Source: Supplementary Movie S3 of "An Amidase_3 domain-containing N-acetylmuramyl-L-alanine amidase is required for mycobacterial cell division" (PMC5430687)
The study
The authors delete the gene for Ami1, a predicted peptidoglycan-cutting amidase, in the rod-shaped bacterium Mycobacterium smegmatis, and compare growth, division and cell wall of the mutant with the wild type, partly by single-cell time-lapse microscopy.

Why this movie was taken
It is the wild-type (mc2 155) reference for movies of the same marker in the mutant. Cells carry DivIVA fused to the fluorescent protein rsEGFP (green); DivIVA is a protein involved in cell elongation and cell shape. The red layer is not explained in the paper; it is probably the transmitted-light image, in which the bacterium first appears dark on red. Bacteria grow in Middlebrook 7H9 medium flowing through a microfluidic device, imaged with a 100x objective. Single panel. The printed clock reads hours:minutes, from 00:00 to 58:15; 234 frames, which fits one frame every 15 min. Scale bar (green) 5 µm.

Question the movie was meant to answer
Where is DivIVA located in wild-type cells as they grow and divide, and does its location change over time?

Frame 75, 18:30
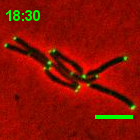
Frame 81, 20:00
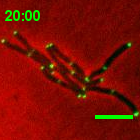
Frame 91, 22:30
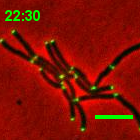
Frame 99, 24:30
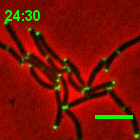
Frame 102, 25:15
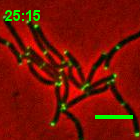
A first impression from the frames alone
One division site keeps a single DivIVA focus for about 9-10 h while a same-age neighbour splits within about 2 h. Seen: two adjacent marks are present at 14:45. The lower one is already a pair at 16:30. The upper one becomes the V apex, looks single until about 23:15, and is a bar or arc by 24:30. Meanwhile both V arms mark septa (by about 19:30) and turn them into paired poles (21:45 and 22:45). Inference: outer-wall separation may be uncoupled from the next round of septation, giving a short branched chain in wild type. This matters as a baseline for a mutant in a wall-cutting amidase. Unresolved twin poles or a neighbouring cell's pole could mimic one focus.

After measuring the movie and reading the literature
One slow-splitting spot: probably two touching cell ends
In one of five division sites followed in a wild-type mycobacterium movie, a spot of a polarity protein looks single for about nine to ten hours while both sister cells divide again, and it is probably, though not provably, two new cell ends still touching rather than an undivided site.

What could not be shown comes first. There is no membrane or wall label, so whether the V apex is one DivIVA cap or two is untested. My direct test failed its control: fitting two spots gives a balanced pair in 27 of 38 apex frames, but also in 14 of 21 frames of a single old pole, and always for a simulated broad single spot.

When Mycobacterium smegmatis divides, DivIVA gathers at the septum and then caps the two new poles. The first reader saw two marks of similar age: one became a pair in two to three hours, the other looked single for nine to ten hours while both arms divided again. The tracking holds. One object runs from about 13:30 to about 23:15, and its arms form and split new septa meanwhile.

It is unusual in this movie: 1 of 5 sites followed. The first-division sisters were 0.84 um apart before their daughters split; new poles at two second-generation sites were at least 0.83 um apart; the neighbour's reached 4.56 um.

I favour two new ends touching tip to tip, at about 65%. The bend turns into a closing V with a notch on its outer side from about 16:30-17:30, near the time the neighbour splits. The signal reaches about twice that of nearby new poles, and the apex is wider than three single poles. Three measurements go against it: old poles are just as bright, the apex is equally wide before the V forms, and the notch opens gradually with no snap. The first reader's view, late wall separation while the next septa form, remains possible at about 20%. What holds the ends together is unknown. The late arc is best fitted by three spots, perhaps including a focus from a cell beneath, which is also untested.

Fig 3 of the paper prints the first V of this movie with one visible spot but not this later site. Figs 2, S6 and S7 show wild-type junctions and cells in line without timing sister contact. The nearest paper opened reports siblings staying in contact after division and DivIVA building up slowly at their new poles; hinged V-shaped daughters are also known. What is left as new is the length of contact at a single site. The three other movies opened cannot test it.

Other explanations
1) Late outer-wall separation with the next septation proceeding meanwhile, as the first reader proposed (about 20%). For: arms stay joined, no gap seen, 1 of 5 sites behaves this way. Against: notch and closing V early, as in the first division, which bends at frame 10 and separates later. A thin residual hinge overlaps with the best explanation.
2) One focus that brightens, or a broad septal disc (about 10%). For: old poles are equally bright and a broad single spot mimics a doublet. Against: long axis near the cell axis at 66-70; wider than three single poles.
3) A neighbouring cell's focus adds the extra signal (about 5%). For: another cell runs under the apex. Against: its visible new pole is tracked separately to the right. This is a likely, untested source of the third spot after frame 95.
Artefacts: no repeated frames; green background flat at 11-12.

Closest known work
Nearest: PMC6978421 (opened). M. smegmatis siblings remain in physical contact for some time after division; Wag31-GFP (DivIVA) at new poles starts near 10% and rises with a 2.4 h time constant; one division site is followed into two elongating poles. Same: touching sister ends that brighten. Left as new: contact at one site lasting past both daughters' next division; no such duration in the passages I read.
PMC4999543 (opened): fast V-snapping leaving a hinge, or straight separation when confined or adhering. Same: hinged V. Differs: no DivIVA marker, no hinge lifetime in the passages read.
PMC3989709 and PMC5871693 (opened): reviews; the second describes V-snapping. Abstracts only: PMC10714820, PMC9878328, PMC6628586, PMC2262848.

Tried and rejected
Two-spot fitting as proof of two caps: withdrawn. My first, small control (5 of 6 single-pole frames called single) was too narrow; with an old pole and simulation added it fails. Dating the split by width: rejected, width is constant from frame 57. Twice-a-pole brightness as proof: weakened, because old poles match it. An abrupt snap in the notch profile: not found. Single-Gaussian fits at frames 99-103 are unstable and not used alone. Several searches returned mainly off-topic papers.

